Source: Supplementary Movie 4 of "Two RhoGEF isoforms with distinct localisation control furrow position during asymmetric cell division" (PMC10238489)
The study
The authors film live, dividing neural stem cells (neuroblasts) from the central nervous system of third-instar Drosophila larvae. A neuroblast divides asymmetrically into a large neuroblast and a small ganglion mother cell (GMC). They study how the small GTPase Rho1 and its activator, the RhoGEF Pebble (Pbl), control myosin and the cleavage furrow during cytokinesis.

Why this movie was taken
RacGAP50C is a component of the centralspindlin complex, found at the spindle midzone and furrow, and is a known partner of Pbl. Here it is depleted by RNAi driven by 69B>Gal4. Left panel: control (69B>Gal4 alone). Right panel: RacGAP50C RNAi with 69B>Gal4. Both express Sqh::GFP, which reports myosin; the display appears to be inverted greyscale, with darker meaning more signal. Images are maximum projections, taken every 20 s. The clock is min:sec from anaphase onset and runs from 01:00 to 08:00. Scale bars 5 µm. Parts of other cells are also visible.

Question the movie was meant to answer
Does depleting RacGAP50C change where myosin is found over time, or the shape and progress of the division, compared with control?

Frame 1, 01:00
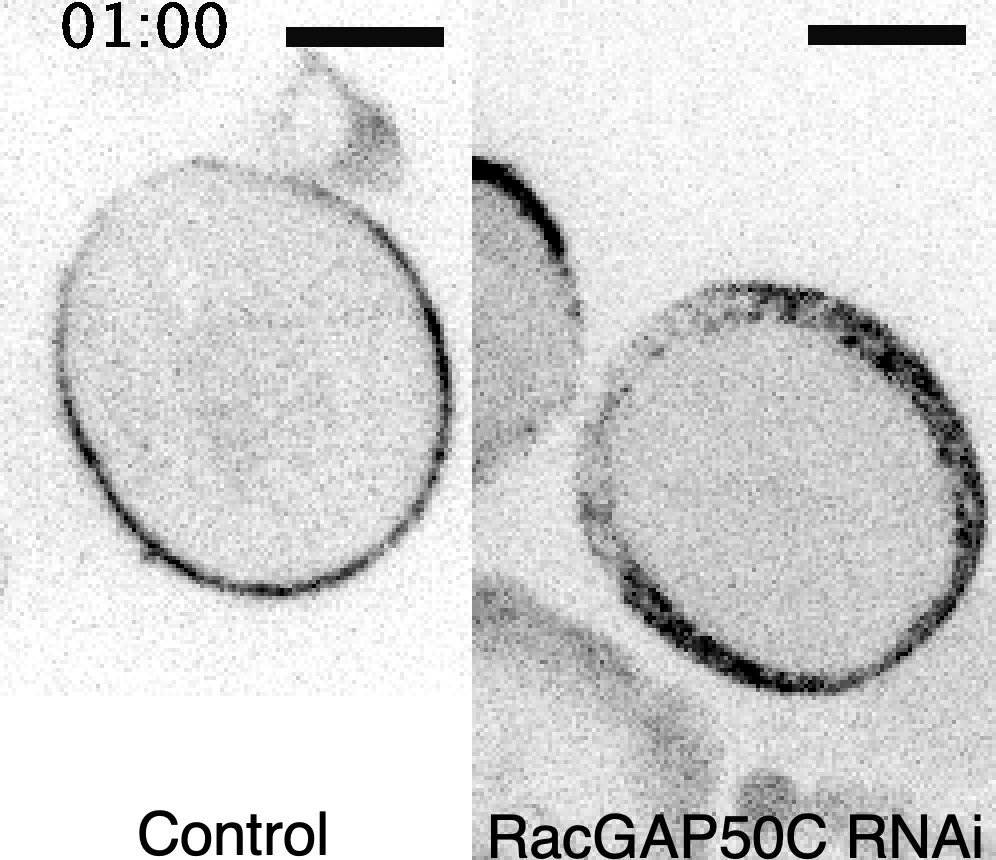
These larval neuroblasts are about to divide unequally, using a cortex of actin and non-muscle myosin II as the motor. Sqh::GFP labels the myosin regulatory light chain, so it shows where myosin gathers but does not directly measure force. In earlier work on fly neuroblasts, myosin coats the whole cortex at metaphase, leaves the apical pole just after anaphase onset and the basal pole somewhat later. This lets the poles expand and biases the furrow toward the basal side, where the small GMC forms. Pbl activates Rho1, which drives myosin activation and actin assembly; centralspindlin, which includes RacGAP50C, is thought to help focus Pbl at the midzone and furrow. The RNAi asks which of these steps need RacGAP50C.

One minute into anaphase, both cells are still rounded and unfurrowed, but their myosin is already polarised: it is faint over one cap, probably apical, and strong along the flanks and the opposite side. Early polar clearing therefore seems to have begun despite the RNAi. The depleted cell's myosin band looks broader and patchier, but the projection may be catching sloping cortex, so I would not yet call that excess recruitment. Whether myosin gathers into a ring that can constrict is still open.

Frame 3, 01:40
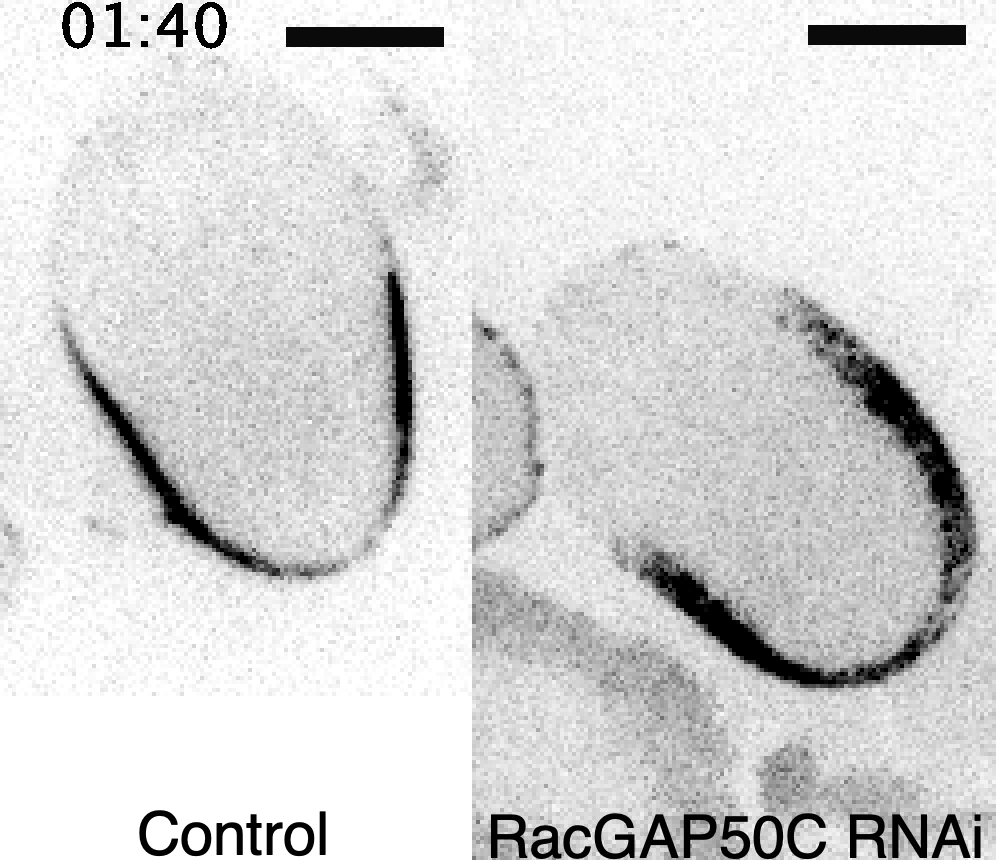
Both neuroblasts are now elongating from one side, because the apical cortex has lost its myosin while the flanks still hold theirs. By 01:20 the apical cap is almost clear, and by 01:40 it bulges outward while the basal end barely moves. Internal pressure probably pushes out the weakened cap as the flanks tighten; they have nearly straightened in the control and are flattening in the depleted cell, whose outer flank still bows outward.

The edge of the myosin zone retreats basally as the flanks strengthen, which fits cortical flow toward the future furrow, though local loss at the pole plus new recruitment at the flanks could look the same. Basal myosin is also thinning relative to the flanks, clearly in the control and partially in the depleted cell, so basal clearing may be starting.

Strong apical clearing and lateral enrichment therefore survive this knockdown, unless residual RacGAP50C suffices. In earlier work, removing centralspindlin left apical clearing intact but abolished lateral enrichment (PMC5680339), so a partial knockdown is a real possibility. The depleted cell's myosin remains broader and patchier, but neither cell has a definite furrow, so focusing and constriction are still untested.

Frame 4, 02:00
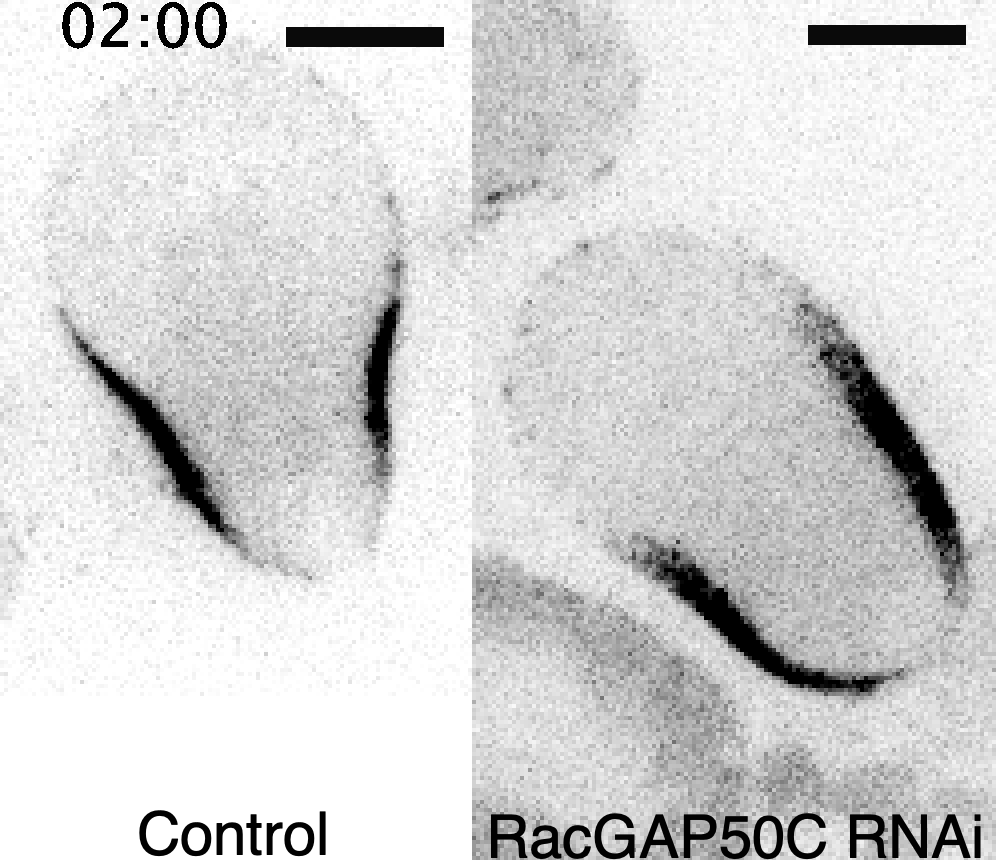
The control neuroblast is moving from polarising its myosin to bending its cortex. Its basal pole has now lost most of its Sqh::GFP, leaving myosin in two flank bands, and one flank has gone from straight to slightly concave while the other is just starting to bend. With both poles relaxed, the flank myosin probably forms a contractile belt that pulls inward and pushes cytoplasm into the swelling apical dome. The belt lies toward the basal end, as expected for a small GMC.

The depleted cell also clears its basal cortex, opening a gap at the basal end, but less evenly: one band still curls under that pole. This confirms the basal clearing suspected earlier and argues that it does not strictly need normal RacGAP50C levels. Its apical cap keeps expanding and its outer flank flattens as the band becomes denser, so the cortex is probably under tension, yet neither flank clearly indents. That could be weaker focusing of Rho1 activity, or just a short delay; one cell over 20 s cannot say which.

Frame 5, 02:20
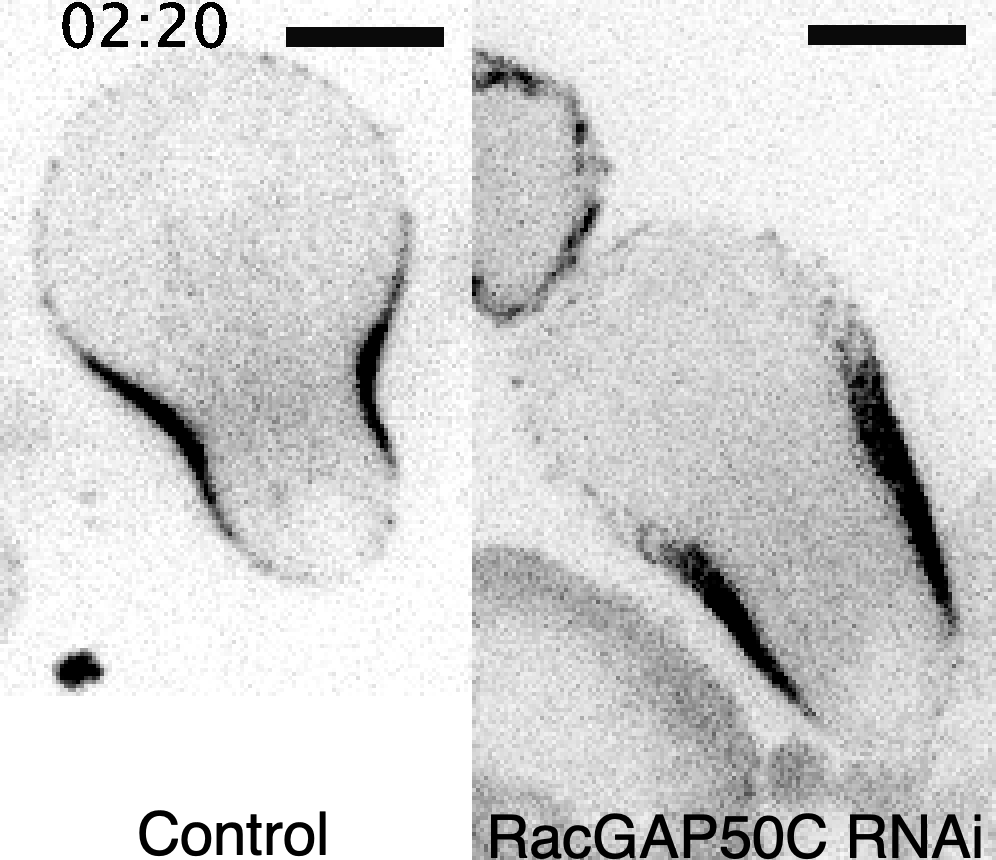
The control neuroblast has now started true furrow ingression: both myosin bands bow inward, and the cortex narrows to a neck between the large apical dome and a rounding basal bud, the future GMC. Myosin is densest around the neck and tapers toward each pole, so the belt is probably shortening as it pinches, while the soft basal cortex takes up displaced cytoplasm.

The depleted cell has finished clearing its basal pole. The myosin that curled under it has gone and the pale basal cap is expanding, so that step was late and uneven rather than blocked. Its flank myosin remains strong, but the bands are straight and converge basally, tapering the cell without forming a neck; the outer band is much longer than either control band and frayed at its apical edge. Myosin recruitment is therefore not what is limiting here. Poor focusing of Pbl–Rho1 activity into a narrow zone is a plausible cause, though delayed furrowing remains possible.

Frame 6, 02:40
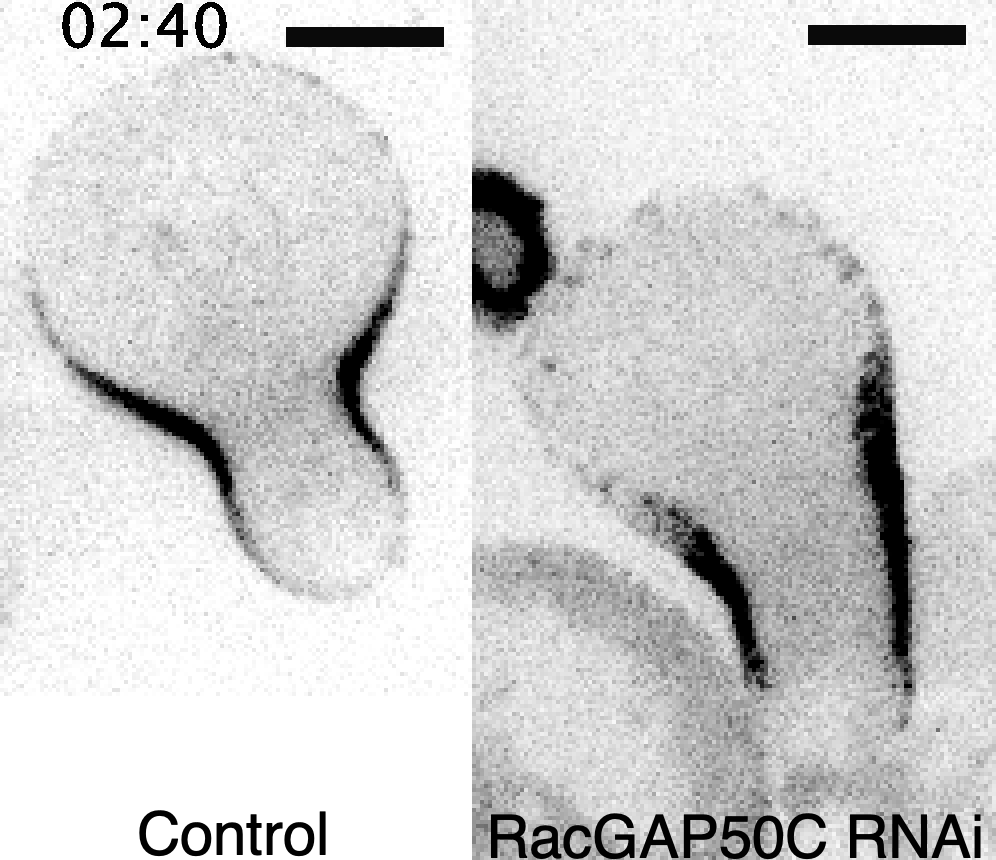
The control furrow is deepening: the neck narrows visibly, both myosin bands bend sharply around it, and the basal bud rounds up as a distinct future GMC. Myosin is densest at the bend, consistent with a focused ring shortening against soft poles.

The depleted neuroblast now begins to furrow too. Its inner band has gone from straight to concave, and the gap between the basal ends of the two bands narrows from about 5.5 to 4.6 µm, so its myosin can still deform the cortex. This favours delayed furrowing over a complete block, but the bending is lopsided: the outer band stays straight and long, about 11 µm. Both bands turn the same way, by about 14° and 9°, so most of the outer band's swing is probably the whole cell tilting, not that flank contracting inward. Force probably remains spread along that flank, as expected if Rho1 activity is poorly focused, although contact with neighbours could also skew the shape. Small myosin patches dot its uneven apical rim, perhaps weak blebbing.

A small ring of dense myosin appears at the apical side, where a neighbour has looked different in almost every frame. Movement of that cell or of the imaged volume explains this better than a contraction.

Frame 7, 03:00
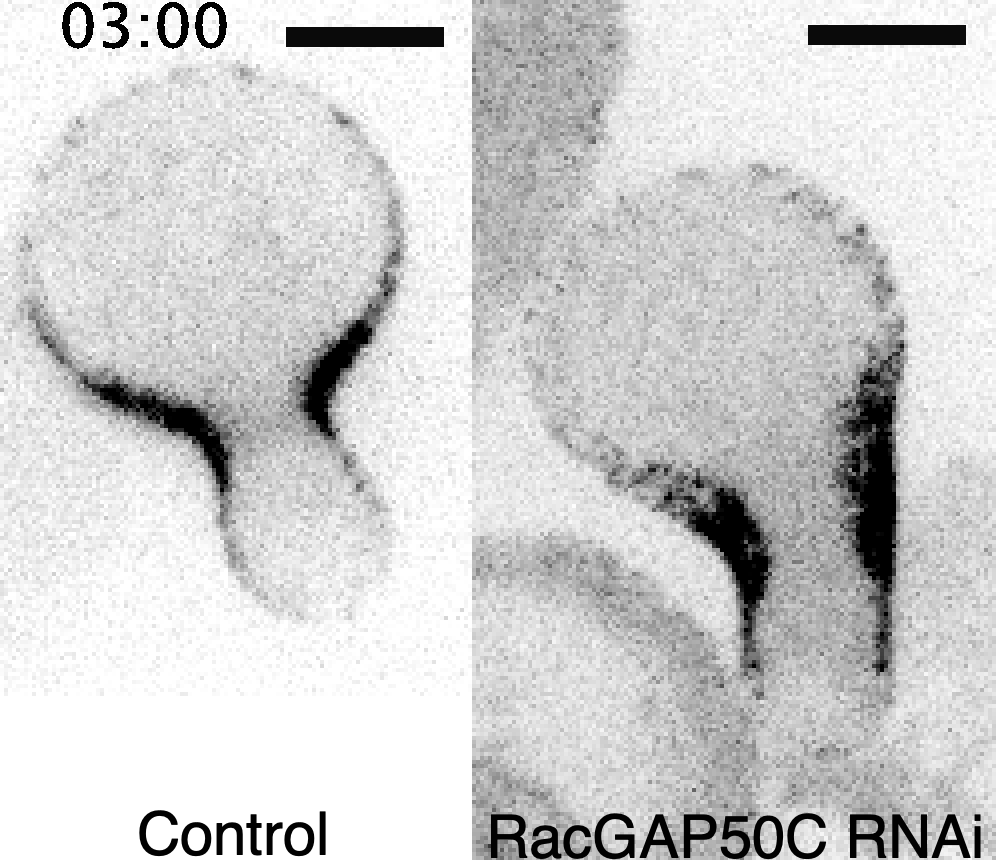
The control ring keeps closing: its neck narrows further, and the dense myosin now ends sharply at the base of the bud, leaving only thin signal on the future GMC. Faint myosin also reappears as a thin line and small patches along the apical dome. This may be the start of the outward myosin spread, or efflux, that leaves the ring while it is still ingressing in other fly neuroblasts (PMC5569077), but it is close to the noise.

The depleted neuroblast now concentrates its myosin too. Both bands lose their basal length to thin tails and thicken halfway along, while the inner flank curves more deeply and the visible basal part becomes a parallel-sided column about 4 µm wide. Its far end overlaps other cells, so I cannot tell whether a bud is rounding up there. Some focusing therefore happens late, but the zone stays broad, the outer flank barely bends, and speckled myosin trails apically along both sides. Loosely confined Rho1 activity, or early outward spread, could explain that; sloping cortex in the projection would also widen the bands.

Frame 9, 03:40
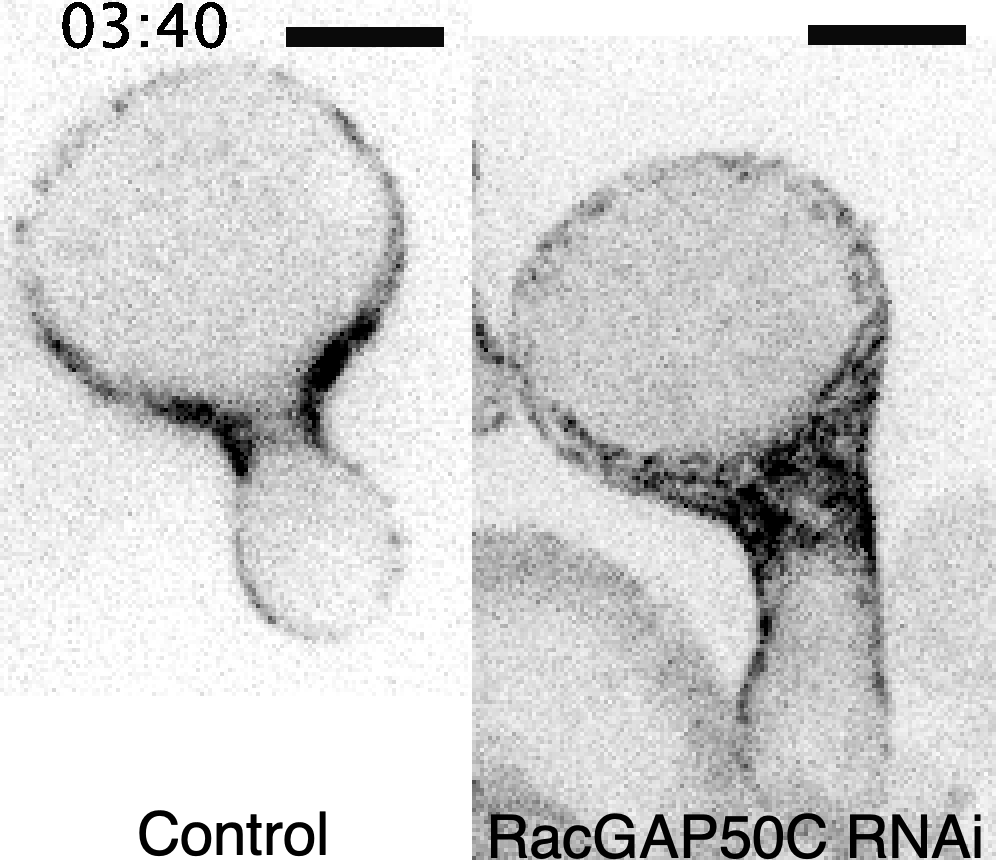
The control ring keeps constricting: its neck narrows to about 3 µm and the future GMC rounds up. Myosin also extends thinly along the neuroblast cortex on both sides of the neck, so the outward spread I thought close to noise now looks more credible.

In the depleted neuroblast, myosin forms a broad filamentous mesh across the furrow region, already present at 03:20. It appears within 20 s, between bands that had looked separate, so the projection has probably caught cortex face-on as the sample or imaging depth shifted, rather than myosin assembling that fast inside the cell. Either way, the contractile zone is a wide belt, not a tight ring. It still pulls: the neck narrows to about 4 µm, though it remains wider than the control's, and its outer flank finally starts to bend inward. Myosin also becomes patchy and stronger around the apical dome, which relative to cytoplasm brightens about as much as the control's, suggesting a similar outward spread. Weak confinement of Rho1 activity could leave the furrow network loose. The end of the basal column is still hidden against other cells, so the shape of its bud cannot be judged.

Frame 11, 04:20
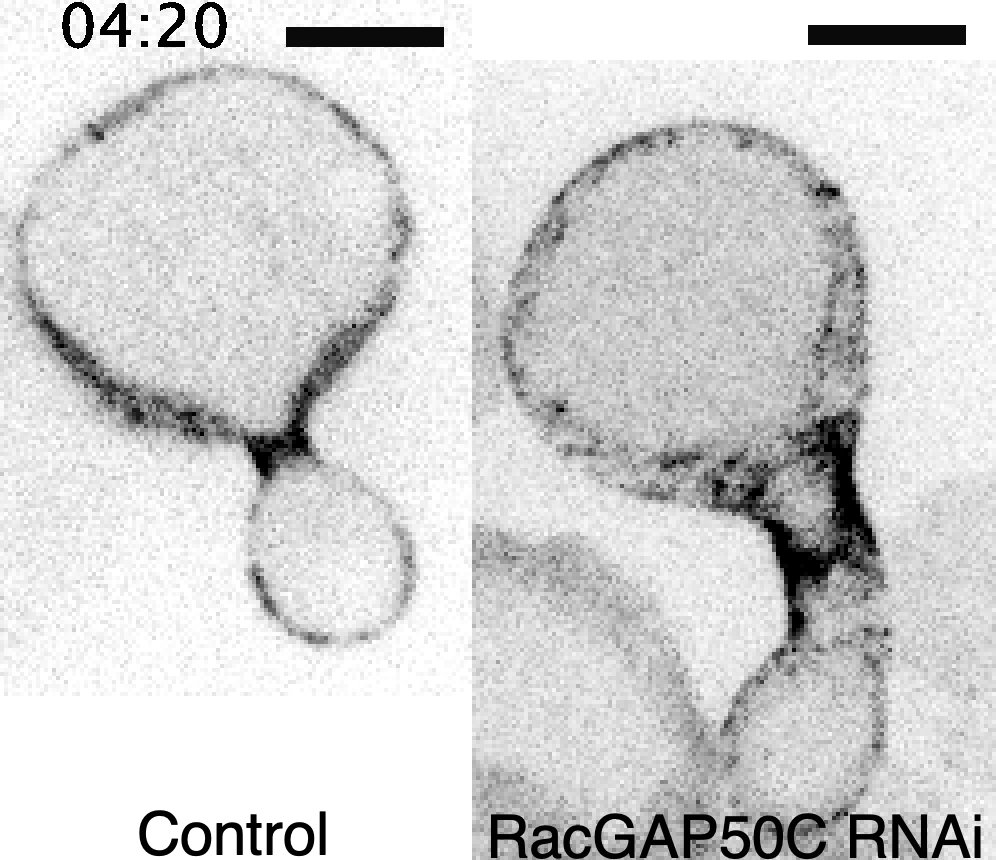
The control ring is closing to a knot. At 04:00 its two dense sides are still distinct, joined by a fainter bridge across a furrow about 2.4 µm wide; by 04:20 they have merged into one compact mass about 1.9 µm wide, so constriction is well advanced but continuing. Myosin loosens into broad fibrous bands on the neuroblast side and becomes stronger around the rounded GMC. This supports outward spread, now reaching both daughters.

The depleted neuroblast keeps constricting, but over a long neck. Its mesh condenses into two dense flank bands with a paler gap between them, and myosin bridges the neck near its basal end, although the contractile zone is still about 3 µm wide. The strongest myosin also sits more basally than before, so the zone may be sliding or gathering toward the bud. Below it a rounded, myosin-outlined bud emerges from among the overlapping cells, so a GMC is forming despite the long neck. Myosin remains patchy around the neuroblast cortex. RacGAP50C depletion thus seems to slow and broaden constriction rather than abolish it; weakly confined Rho1 activity still fits, and completion remains untested.

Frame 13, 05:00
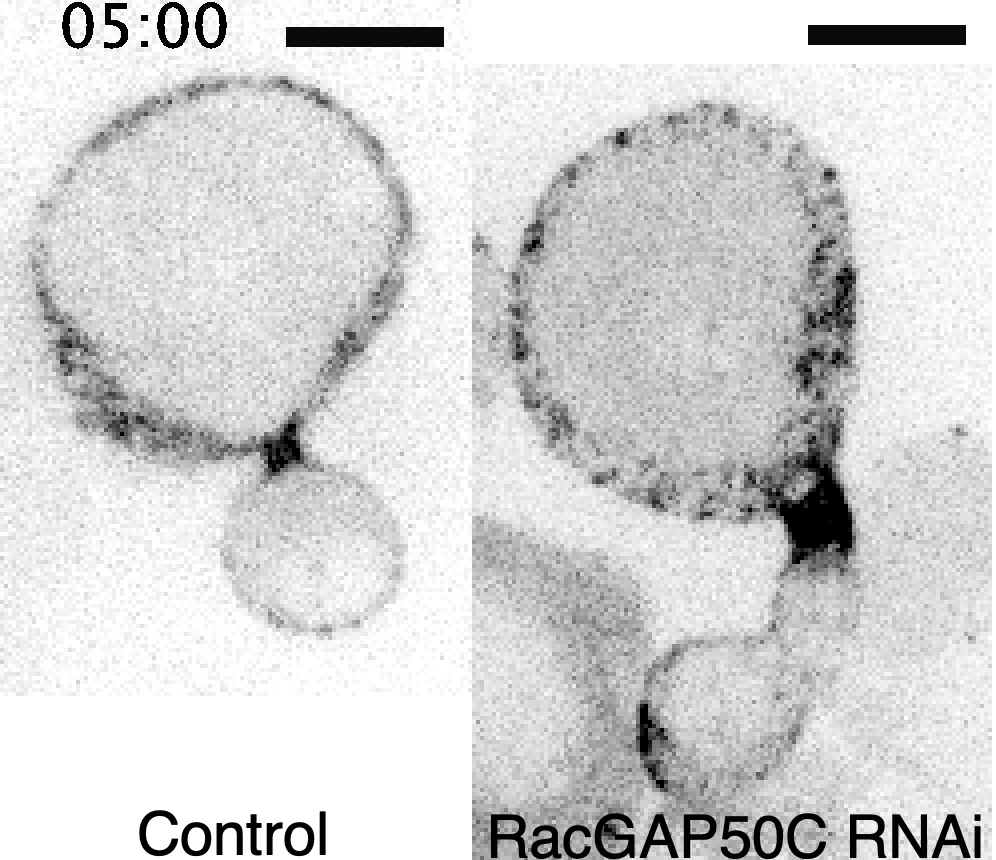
The depleted neuroblast finally gathers its furrow myosin into one compact mass. By 04:40 the two flank bands merge, and by 05:00 they form a dense plug roughly 2 µm across, against about 1.3 µm for the control's knot. Late focusing therefore survives the knockdown, perhaps through residual RacGAP50C, other Pbl-recruiting routes or contraction of the network itself. The control passed through a similar width at about 04:20, so the depleted furrow lags by well under a minute here. The plug may be a closing ring, but the projection cannot show whether its lumen is open.

The basal myosin trail disappears, leaving a pale stretch of neck between plug and bud; this argues against my suggestion that the zone slides toward the bud. The bud bends sideways and shows a dense myosin crescent in one frame, which may simply be cortex caught face-on. Coarse clumps encircle the neuroblast and thicken along its outer flank. Over the apical dome, however, cortical myosin is no stronger relative to cytoplasm than in the control, so I see patchier outward spread, not clearly more of it.

The control knot keeps closing, its GMC is now round and loses cortical signal, and a pale, myosin-poor zone appears inside it, probably a re-forming nucleus.

